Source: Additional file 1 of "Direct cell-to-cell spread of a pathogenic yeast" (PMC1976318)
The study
The authors infect cultured macrophages with the pathogenic yeast Cryptococcus neoformans and use long time-lapse microscopy to follow the internalised yeast and the host cells after phagocytosis.

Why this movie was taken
It follows one infected cell in a culture of primary human blood-derived macrophages, activated with LPS and IFN-gamma. The yeast is strain JEC21 (serotype D), opsonised with human serum and given at ten yeast per macrophage for 2 h; non-internalised yeast were then washed off. There is no fluorescent marker: the image is greyscale transmitted light (it looks like phase contrast, but the paper does not say), 32x dry objective, 37°C. Single panel, cropped and sharpened. In the first frame only, a semi-opaque mask darkens everything except one infected macrophage, and a white arrow points to the yeast of interest. One frame every 90 s; the printed clock runs from 0 to about 6 h 10 min. No scale bar.

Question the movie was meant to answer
What happens to the marked yeast and its host macrophage over the hours after uptake, and how do neighbouring macrophages behave?

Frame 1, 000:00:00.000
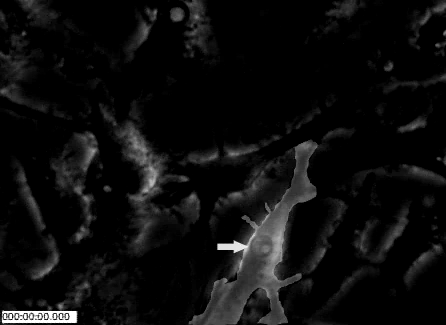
The marked macrophage has already taken up a *Cryptococcus neoformans* cell and is holding it in the thick central part of its body, where the arrow points to a single round body with a distinct rim and no visible bud. Serum probably helped this uptake: complement and any antibody deposited on the yeast's polysaccharide capsule can engage complement and Fc receptors, and actin then pulls the membrane around the particle. The yeast should therefore lie in a phagosome, although unlabelled transmitted light cannot show that membrane or its acidity.

Normally a phagosome fuses with lysosomes and kills its cargo, and LPS and IFN-gamma are meant to strengthen that attack. In other work, *C. neoformans* often survives in the acidified compartment, buds there, and can leave by lysing the host or by being expelled from a living one. The movie will test which fate this yeast meets, and whether nearby macrophages play a part.

For now the host looks intact and well attached: it is stretched lengthwise, with a narrow extension at one end and several short side processes, as expected of a spread, polarised macrophage. Other macrophages crowd around it, some apparently close enough for contact, but the mask hides most of their outlines and any yeast they carry.

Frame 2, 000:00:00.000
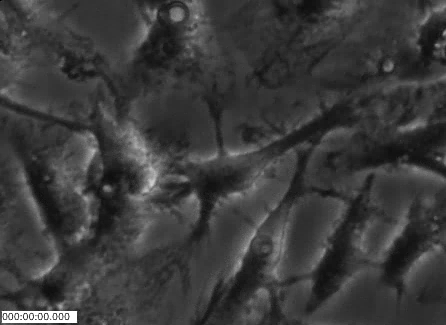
The infected macrophage has not visibly changed, because the clock has not advanced and only the mask has gone; the yeast is still a single rimmed body inside it. What the unmasked view adds is the setting. The host belongs to a loose network of elongated macrophages. Its narrow extension reaches a long neighbour, and thin processes run from its flank and lower body toward the spindle-shaped macrophage beside it. These look like contacts, but transmitted light cannot tell touching membranes from overlap or a continuous cytoplasmic bridge.

One refinement to the first note: the yeast lies at the edge of the dense, thick cell body, where the cytoplasm thins toward the extension, so probably not far from the plasma membrane. A larger ringed body lies near another macrophage, and may be a further yeast, inside or outside it. With neighbours this close, any yeast the host releases could be met quickly by another phagocyte.

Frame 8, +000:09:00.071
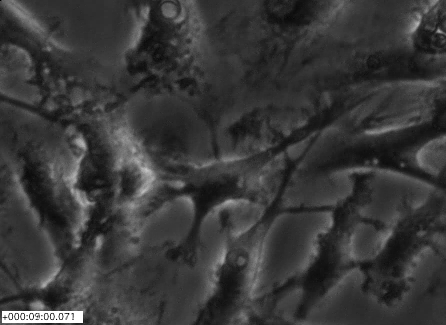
The infected macrophage is healthy enough to keep crawling and probing, and it carries its yeast along. Over nine minutes its thick body shifts sideways toward the branched neighbour. The yeast travels with it, keeping its place where the cell body meets the extension, still single, rimmed and without a visible bud. This fits cargo held inside the host, with no sign yet of expulsion or lysis.

Its contacts are changing faster than the yeast. A thin process from the host's flank reaches, or overlaps, the branched neighbour by about 4.5 minutes, then separates and shortens into a blunt, club-shaped stub. Meanwhile the extension narrows where it meets the long neighbour, and the process toward the spindle-shaped macrophage becomes a thin, straight strand, probably under tension. Actin-driven protrusion and actomyosin retraction probably drive this. The neighbours are active too: the branched cell's lower arm ends in a ruffled foot. No yeast is seen passing between cells.

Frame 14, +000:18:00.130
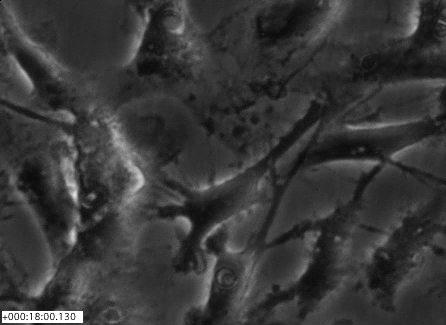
The infected macrophage keeps its yeast while its dense cell body draws away from the long extension, which supports transport inside the host. The yeast shifts in the same direction and stays near the junction between body and extension. It is still single, with no visible bud. Its rim now looks like two concentric rings, but a small change in focus could do that, so I would not read it as capsule growth or phagosome swelling.

The host's broken contact with the branched neighbour is being rebuilt. The club-shaped stub lengthens again around 12 to 13.5 minutes, and the neighbour's lower arm swings in and shortens, until by 15 minutes the two meet or overlap; they remain close at 18 minutes. Retraction was therefore not a lasting separation. The strand to the spindle-shaped macrophage persists but is now broader and ruffled, while that cell sends a process to the long neighbour. Actin-driven probing probably explains these changes. No yeast passes through any contact.

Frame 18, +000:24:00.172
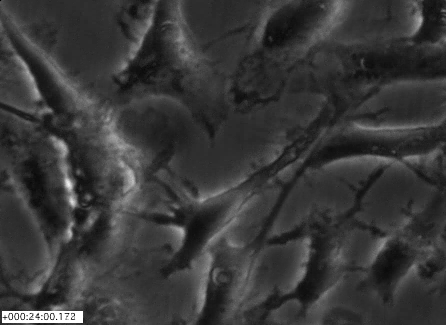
The infected macrophage holds on to its yeast but loses its contact with the branched neighbour a second time, so this contact is brief and repeatedly remade. Its club-shaped stub shrinks back into the cell body over the first few minutes, while the neighbour's lower arm straightens and swings away. The yeast stays single and unbudded near the junction between body and extension, shifting only slightly with the host. The double ring has faded, which favours focus over capsule or phagosome growth.

The branched neighbour is reorganising too. Its long arm spreads into a ruffled sheet by about 21 minutes, then narrows to a ragged strand, while on the opposite side a tapered process reaches or overlaps the large, granular macrophage. Local bursts of Arp2/3-driven actin assembly followed by myosin contraction would probably explain this. The ruffled process between host and spindle-shaped cell persists, and no yeast is seen moving through it.

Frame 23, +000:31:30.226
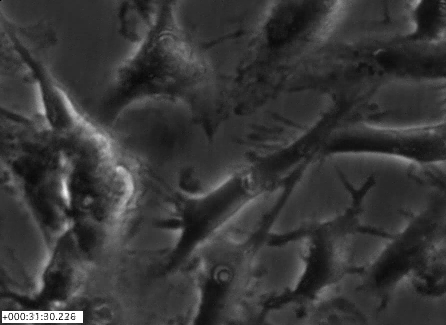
The infected macrophage still holds its yeast, single and without a visible bud, and its extension still reaches the long neighbour. The yeast's double ring returns with almost no displacement, which again fits a focus change better than growth.

The surrounding cells remodel more. The branched neighbour's ragged long arm fills into a thick, smooth column by about 28.5 minutes, probably as cytoplasm moves into it, while fine, spike-like processes line its free edge and its process toward the granular macrophage shortens. At 31.5 minutes small ringed bodies appear in or over the arm; they could be yeast coming into focus or vacuoles, but no uptake or transfer is seen. The spindle-shaped macrophage loses its apparent contact with the long neighbour and is left with a forked tip, yet keeps its process to the host. The granular macrophage closes much of the bright gap separating it from the cell beside it, probably by spreading against or over that cell.

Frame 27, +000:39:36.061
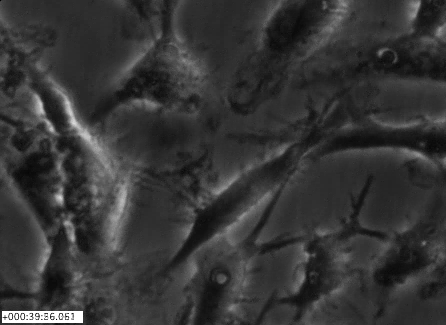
The infected macrophage keeps its yeast in place, single and with no visible bud, while its own extension thins to a taut strand between the cell body and the long neighbour, probably under actomyosin tension. The yeast now shows one dark rim around a bright centre. This appears across a clock gap of nearly four minutes, probably with refocusing, so it is not evidence of growth or killing.

The branched neighbour reorganises most. It draws in its short lower spikes and becomes a smoother spindle, while the far end of its thick arm thins into fine branches. From its opposite flank a small knob spreads into a ragged, ruffled process, and by about 38 minutes fine strands reach or overlap the granular macrophage, restoring the link that had shortened. The small ringed bodies over its arm have faded, which weakens their reading as yeast.

In another macrophage beyond that arm, a partial arc becomes a complete bright ring by 34.5 minutes: probably another yeast coming into focus, not a new uptake. No transfer is seen.

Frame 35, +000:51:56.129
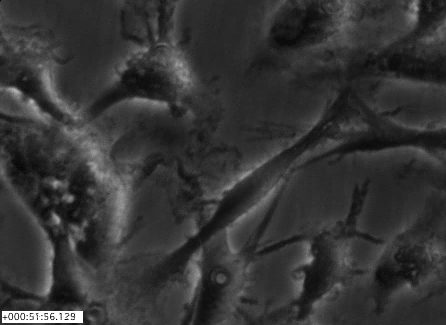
The infected macrophage still holds its single, unbudded yeast in place. Its strand to the long neighbour and process to the spindle-shaped cell both persist, so it shows no sign of lysis or expulsion.

The branched neighbour stretches into a long, slender spindle. By about 50 minutes its lower arm touches or overlaps the host's near corner, again remaking that contact. At its far end, fine branches merge into a tapered tip, meeting a new side process from the long neighbour. Actin-driven extension with contractile tension probably shapes both. Its ragged process toward the granular macrophage stays mobile and looks patchier by the end.

The bright seam within the granular mass fades by about 50 minutes, leaving clustered bright vesicle-like bodies. Closer apposition or overlap is likely; fusion cannot be shown without seeing membranes.

The ringed body in the macrophage beyond the branched cell's arm disappears from view by 44 minutes, probably through a focus change or movement out of the focal plane. No transfer is seen.

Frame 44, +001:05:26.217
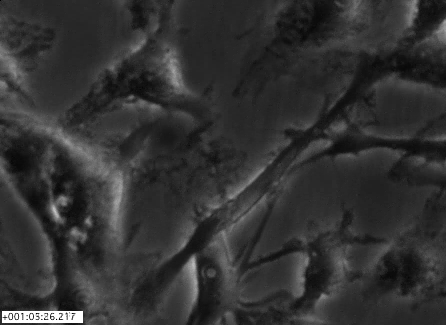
The infected macrophage still holds its yeast, single, rimmed and without a visible bud, and carries it a short way as the cell body shifts. An hour after the clock started, there is still no visible replication, lysis or expulsion, although without a viability marker the yeast could be alive, dormant or dead. The host's taut strand persists, and a curved process now appears to join its flank to the spindle-shaped cell's lower body, a second link besides the older one.

The branched neighbour extends its tapered tip until, by about an hour, it meets or overlaps the macrophage beyond it as a thick column. The long neighbour's side process to that tip thins and loses its apparent link, though its own end still abuts the spindle's flank.

Around the granular macrophage, one neighbour withdraws its blunt arm over about ten minutes, while the arm of another becomes ragged. A bright elongated outline returns within the granular mass by 55 minutes, so the fading I noted earlier was not evidence of lasting closure or fusion. No transfer is seen.

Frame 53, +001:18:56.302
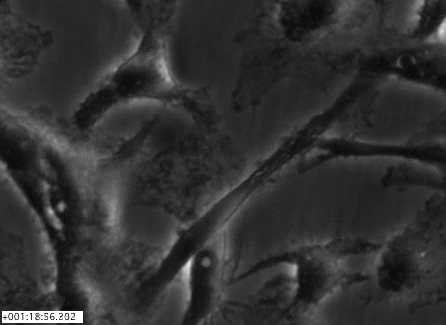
The infected macrophage loses its taut strand to the long neighbour but keeps its yeast. The strand first lengthens as its far end moves along the branched neighbour's flank, while the long neighbour's tip draws back into a blunt fork. From about 1 h 16 min the strand gives way in steps: its far part thins, then a shorter, curved process is left at about 1 h 17 min, and only a remnant lies beside the host at 1 h 19 min. The far adhesion probably lets go and the host then draws the process in over a few minutes; a purely elastic recoil should be over within seconds. A finer filament from the host's flank to the branched neighbour persists, as does the spindle-shaped cell's older process. The newer curved link has become a ruffled sheet.

The host's dense cytoplasm now forms a smooth, rounded end around the yeast, which is single and without a visible bud. Its fainter outer ring again fits a focus change.

A bright ring reappears in the macrophage beyond the branched cell, probably the same yeast or vacuole refocused, supporting the earlier reading. No transfer is seen.

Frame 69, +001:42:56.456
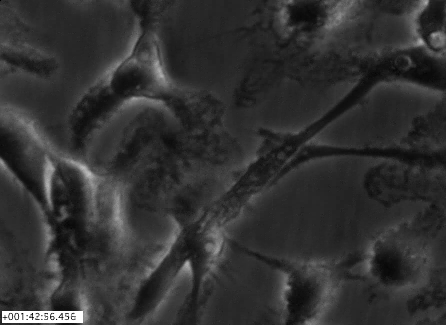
The infected macrophage presses its yeast-bearing end further along the branched neighbour's flank and slims behind it. From about 1 h 20 min to 1 h 39 min the yeast advances steadily with the host's end, by about two widths of its bright core, while the dense body below tapers to a stalk, probably by cytoskeletal contraction or forward flow of cytoplasm. Over the last few minutes it slips back slightly. By 1 h 43 min the single, apparently unbudded yeast lies in a pale zone at the cell junction, with fine spikes, perhaps retraction fibres, along the host's edge. Overlap and halo hide the boundary there, so I can no longer say with confidence that the host alone encloses it; neither transfer nor expulsion is shown.

The spindle-shaped macrophage keeps a straightened process pointing to this junction as its own body shifts away. The branched neighbour slims at its far end while its middle broadens and fills with small ringed bodies, probably vacuoles.

Beyond it, a second bright round body appears beside the ringed one by 1 h 35 min, probably another yeast moving into view.

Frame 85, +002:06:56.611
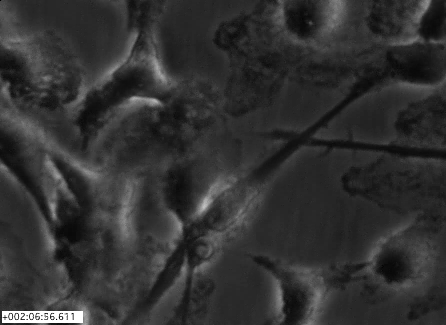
The host macrophage keeps narrowing below the yeast, and the yeast moves to and fro inside its end. It slips back toward the stalk by about one core width by 1 h 55 min, when its ring lies in a rounded pocket at the top of the stalk, then climbs back toward the crotch with the branched neighbour by about 2 h 05 min. The stalk thins further, with a ruffled flap beside it. A yeast that shuttles with its pocket fits the host still holding it, but the boundary with the branched cell remains unresolved. No bud, lysis or transfer is visible.

The spikes beside the yeast are gone by about 1 h 55 min, and the spindle-shaped macrophage draws its process back to a free, pointed tip. The branched cell's vacuole-filled middle smooths, then flattens into a pale sheet above the yeast. Beside it, a dense lobe condenses from the thin, ragged sheet that lies between the branched cell and the granular mass; which cell owns it cannot be told.

A slender process, probably the long neighbour's, frees itself from the branched cell's flank, then appears to cross its arm and emerge beyond it, so overlap can mimic contact here. Elsewhere, two macrophages spread broad ruffled sheets, probably by actin assembly. The far ringed body comes and goes, again fitting focus.

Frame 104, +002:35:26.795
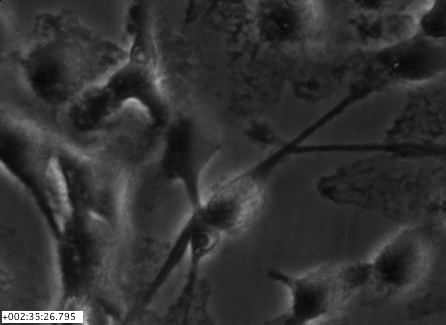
The host still appears to hold its yeast in the pocket at the top of its stalk. The yeast creeps slightly toward the crotch with the branched neighbour, remaining single with no visible bud. Its rings and dark centre vary without clear enlargement, so focus explains them better than growth. The stalk below looks fuller again, so its narrowing was not steady progress toward detachment. No lysis, expulsion or transfer is visible.

Beside the yeast, the branched cell draws its vacuole-filled middle into a compact, rounded body, most clearly after about 2 h 22 min, probably by actomyosin contraction; its far arm stays anchored. The dense lobe behind it moves away from the junction but trails a tapering tail, probably a persistent adhesion.

The spindle-shaped macrophage shortens its free process and builds a thicker bridge to its rounded neighbour, although fusion cannot be judged. The macrophage above the granular mass bends into an arch, and a small ringed body becomes visible in its stalk by about 2 h 26 min: possibly a yeast or vacuole, not observed uptake.

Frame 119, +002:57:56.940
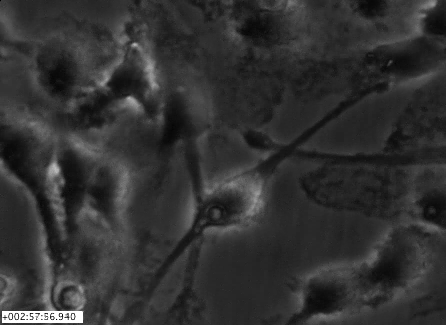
The marked yeast crosses the junction and now lies within the outline of the branched neighbour, so this is probably direct transfer between macrophages. It climbs within the pocket at the top of the host's stalk from about 2 h 40 min and reaches the junction by about 2 h 46 min. By 2 h 49 min it lies in the neighbour's dark, compact body, clear of the pocket, where it stays. What is left of the pocket is a ruffled cap on the stalk, and it flattens by about 2 h 53 min as a smooth recipient edge closes below the yeast. The yeast remains single and unbudded.

The visible part of the host does not lyse: its stalk persists as a pale, thin process reaching the neighbour's lower edge, although its main body lies outside the field and cannot be judged. No free extracellular stage is visible, but brief expulsion and re-uptake in the narrow contact zone, local fusion or overlap cannot be excluded without membrane markers. Later work on this kind of transfer favours coordinated expulsion and re-uptake (PMC9302974); earlier work proposed fusion with actin around the shared yeast (PMC1988836).

The recipient keeps its lower arm, while its far arm draws to a blunt tip near the macrophage beyond. The spindle-shaped macrophage retracts its pointed process. Another large ringed body, probably yeast, appears below the granular mass.

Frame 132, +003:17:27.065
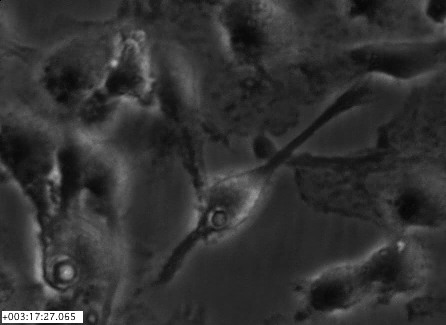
The recipient macrophage keeps the yeast after the apparent transfer. For another 20 minutes it stays within the cell's compact body, single, rimmed and without a visible bud. This stable hold favours internalisation over overlap, although unlabelled light cannot show a phagosome membrane.

The pale strand that I read as the host's stalk breaks. It thins by about 3 h 04 min, has a free lower end by 3 h 07 min, and is only a stub against the recipient by 3 h 11 min. Because it shortens toward the recipient, that strand may partly have been the recipient's own process, or host membrane left attached to it. The old host is no longer visibly connected.

The recipient's lower arm stays anchored until about 3 h 14 min, then pulls back to a blunt tip within three minutes, probably as its adhesions release under actomyosin tension. Its opposite end smooths and broadens beside the macrophage beyond.

The larger ringed body near the granular mass is carried toward it without budding, probably inside a macrophage.

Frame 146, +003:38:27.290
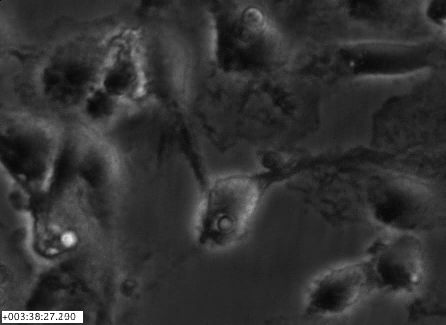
The recipient macrophage dismantles its spindle shape and rounds up, with the yeast still inside. Its lower arm narrows at the tip by 3 h 20 min and is a short stub by 3 h 25 min. Its far arm shortens over the same minutes, losing the macrophage beyond, and is reduced to almost nothing by about 3 h 35 min. Adhesions probably released at both ends as actomyosin pulled the cell in. It stays attached above, by the tapering dark process there and by a short process meeting the dark strand of the flat macrophage. The yeast moves little, single and without a visible bud, which strengthens the case that this cell owns it. Nothing suggests lysis.

The flat macrophage above spreads a thin, ragged-edged sheet into part of the vacated space, and a ringed body, perhaps yeast, becomes clear in another cell's dense body.

Near the granular mass, the larger ringed body leaves the dark-rimmed pocket that held it. Between about 3 h 32 min and 3 h 38 min it moves to the pocket's inner side, loses its rings and becomes an evenly bright body, while small bright vesicles remain in the pocket. This could be expulsion from a living macrophage, or only a rise in depth within it; membranes are not visible, and nothing marks yeast death.

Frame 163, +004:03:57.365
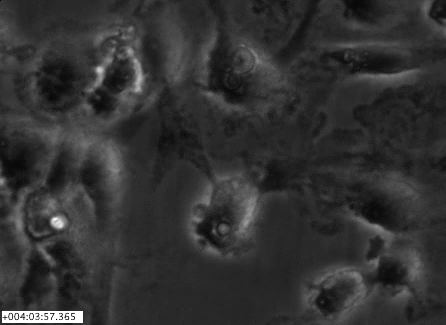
The recipient macrophage keeps the yeast and stays rounded, but its surface becomes active again. From about 3 h 59 min, dark lobes and small knobs push out from its lower flank, next to the yeast. These are probably actin ruffles or blebs: the cell may be starting to respread, and this is not the swelling and loss of contrast expected of lysis. The yeast drifts only slightly, single and with no visible bud.

The recipient's tether to the macrophage above flattens. The thick dark process becomes a pale, ragged fan, ending in a thin filament at the recipient. The link to the flat macrophage persists as a short, broad dark patch.

Another macrophage carries its ringed body toward the recipient, and by about 3 h 55 min a second, smaller ring lies against the first. That is probably a second yeast or an existing bud coming into view, since minutes are too short for bud growth. Near the granular mass, the bright-cored body moves slightly further inward without dividing.

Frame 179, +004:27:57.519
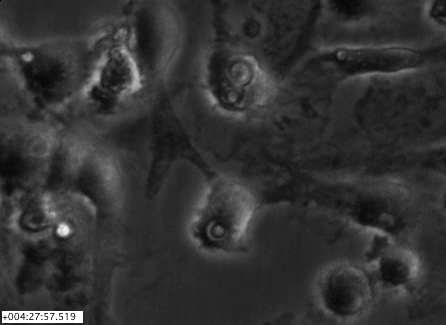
The recipient macrophage calms its surface instead of respreading: the lobes beside the yeast are largely gone by about 4 h 11 min, so they were probably transient ruffles or blebs, and my suggestion of early respreading is not supported. It stays rounded and keeps the yeast, still single with no visible bud; the clearer outer ring again fits focus.

Its neighbours reshape around it. The ragged fan above condenses into a forked process, one branch thickening onto the recipient while the other lengthens to a free tip from about 4 h 20 min, probably by actin-driven extension. The flat macrophage draws in its thin sheet and keeps a broad, tapering link to the recipient.

The macrophage with two rings contracts into a compact, bright-edged body. Its rings fade near 4 h 11 min and return together, so this is persistent cargo, though two yeasts and mother with bud remain indistinguishable. Farther off, the spindle-shaped macrophage that once touched the first host changes abruptly within the last 4.5 minutes: its ruffles vanish, it becomes a smooth sphere, and its bright halo fades. That suggests swelling, perhaps before lysis, more than ordinary contraction; death cannot be judged yet.

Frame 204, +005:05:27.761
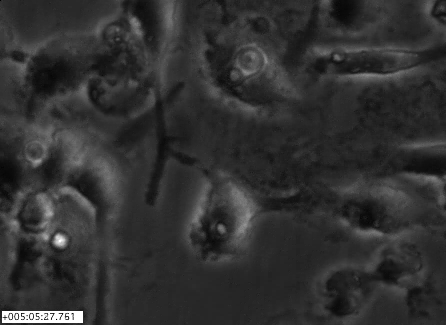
The recipient macrophage still holds the yeast about two hours after the apparent transfer, with no visible bud, lysis or expulsion. It stays rounded, but ragged lobes return on the flank beside the yeast by about 4 h 53 min and persist, so its cortex is active again. The yeast's ring shrinks to a bright core by the end, probably through focus or tilt rather than killing.

Three other macrophages, by contrast, probably die. The smooth sphere collapses by 4 h 29 min into a dim, irregular remnant that then stays almost motionless. Its rounded neighbour does the same, ballooning at 4 h 49 min and collapsing within 90 seconds. The arched macrophage above the granular mass loses its bright edge and balloons at 4 h 37 min, leaving a flat remnant. Swelling, sudden loss of contrast and then stillness fit membrane rupture, though without a viability dye the cause is unknown, and no yeast is seen leaving them.

The forked process above narrows into a slender, dark branched strand, its arm to the recipient ending as a thin thread. The two-ringed macrophage flattens by about 4 h 53 min; near 4 h 59 min its rings seem to share an outline, fitting mother and bud or two yeasts in one compartment, without clear bud growth. A further ringed yeast comes into view near the granular mass by 4 h 34 min.

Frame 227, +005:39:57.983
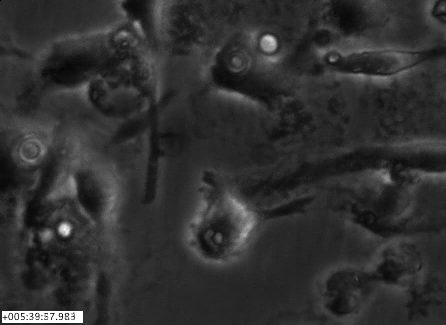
The recipient macrophage still holds the marked yeast, single and with no visible bud, while its cortex settles again: the ragged lobes shrink, leaving a smoother, rounder cell by 5 h 34 min. Its thread to the branched strand above parts briefly near 5 h 11 min, is bridged again within minutes, and is finally lost after about 5 h 28 min, leaving a blunt, ragged process. Its opposite process lengthens to touch or overlap the next macrophage by about 5 h 22 to 5 h 28 min and has a free tip from about 5 h 30 min. That neighbour, which carries a ringed body, balloons at 5 h 32 min, dims and becomes nearly still, so it probably lyses. A thick dark arm also extends, or condenses, over the flat macrophage toward the recipient.

The two-ringed macrophage parts its cargo. The rings separate by 5 h 22 min, and between about 5 h 25 and 5 h 26 min the larger changes within one frame from a ringed to an evenly bright body beyond the dense cell body. The smaller stays inside, so they are now two yeasts, or a mother and a detached daughter. The host remains intact, so this may be expulsion from a living cell, although thin overlying cytoplasm could still enclose the bright yeast. In cultured human monocytes, others counted 6 extrusions and 2 transfers among 27 infected cells (PMC2670303).

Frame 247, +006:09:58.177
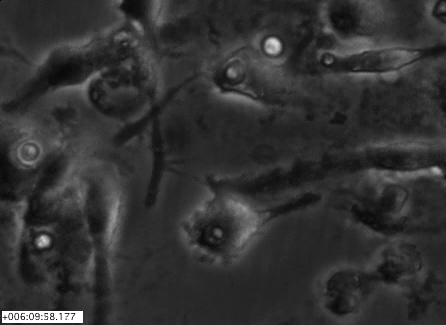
The recipient macrophage ends the movie still holding the marked yeast, over three hours after the apparent transfer. The yeast remains single, with no visible bud, so this looks like lasting retention without visible replication; viability is unknown. The host cell stays rounded but alive by its behaviour: ragged lobes, probably actin ruffles or blebs, return beside the yeast, and its surface keeps changing while the collapsed neighbours stay still. The thick arm over the flat macrophage thins around 5 h 55 min, then fills again and meets or overlaps the recipient's blunt process by 6 h 10 min.

The formerly two-ringed macrophage flattens around its smaller yeast, and its sharper outline leaves the larger, bright yeast outside. That yeast barely moves and is not retaken, which strengthens the case for expulsion from a living cell, though a thin covering membrane could be invisible.

Near the granular mass, spreading cytoplasm closes a bright gap and a rounded macrophage stretches into a tailed spindle. The bright yeast there does not divide but jitters irregularly, often by half its width or more between frames, far more than the marked yeast. It is therefore loosely held, either outside the cells or free in a fluid-filled vacuole.

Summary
Macrophages take up opsonised *Cryptococcus* by actin-driven phagocytosis. The resulting phagosome should kill the yeast, but in other work the fungus often survives, replicates or escapes. Here the marked yeast starts inside an elongated host that keeps crawling and carries it along. The host makes and breaks contact with a branched neighbour during the first half hour; from about 50 min the two stay in contact or overlap. The yeast advances toward this junction from about 1 h 20 min to 1 h 39 min, slips back and returns, and waits in a pocket at the host's end. It climbs from about 2 h 40 min, reaches the boundary by about 2 h 46 min and lies within the neighbour's body by 2 h 49 min. The apparent donor process breaks by 3 h 07 min. The recipient retracts its arms, rounds up by 3 h 38 min and retains the yeast to 6 h 10 min. The marked yeast never visibly buds. The recipient stays active and does not lyse, but four other macrophages balloon, collapse and fall still between about 4 h 28 min and 5 h 34 min, so they probably die. Other neighbours keep extending and retracting, probably through actin assembly and actomyosin contraction.

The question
The movie answers partly. The yeast apparently passes from its host to an adjacent macrophage without visible host lysis or a visible free stage. The frames from 2 h 40 min to 2 h 53 min show the crossing. Those from 3 h 07 min to 3 h 38 min give the strongest support, because the recipient separates from the donor process and rounds up with the yeast still inside. Neighbours act as contact partners, and one becomes the new host. Without membrane markers, expulsion with immediate re-uptake, local fusion, or overlap hiding the exchange cannot be told apart; later work favours coordinated expulsion and re-uptake (PMC9302974), earlier work fusion (PMC1988836). The donor's body lies outside the field, so its later fate is unknown. The yeast's viability is not measured, but in mouse macrophages transfer was not seen with heat-killed yeast, beads or blocked actin (PMC1988836), which hints that this yeast was alive when it crossed.

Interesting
1. A second macrophage may expel a yeast. Its paired rings separate by 5 h 22 min, and the larger becomes a bright body outside the cell by about 5 h 26 min. Another yeast leaves its pocket in a similar way near 3 h 35 min and later jitters as if loose. One population might therefore use both expulsion and transfer, as reported in human monocytes (PMC2670303). Confidence is moderate for the first and low for the second; membrane dye and an antibody that reaches only extracellular capsule would test both.

2. Lasting contact precedes transfer by nearly two hours, after several brief contacts. Contact alone is therefore not enough; a change in the yeast, its phagosome or the recipient may set the moment. Confidence is low from one event; many pairs could be scored with a phagosome marker, and actin inhibitors added after uptake would spare the initial phagocytosis.

3. Four macrophages collapse within about an hour while the recipient, holding its yeast, stays active. One dying cell carries a ringed body, but the others show no clear release of yeast, so infection, activation by LPS and IFN-gamma, or illumination could each be the cause. A membrane-rupture dye and uninfected activated cells filmed in the same way would separate these.

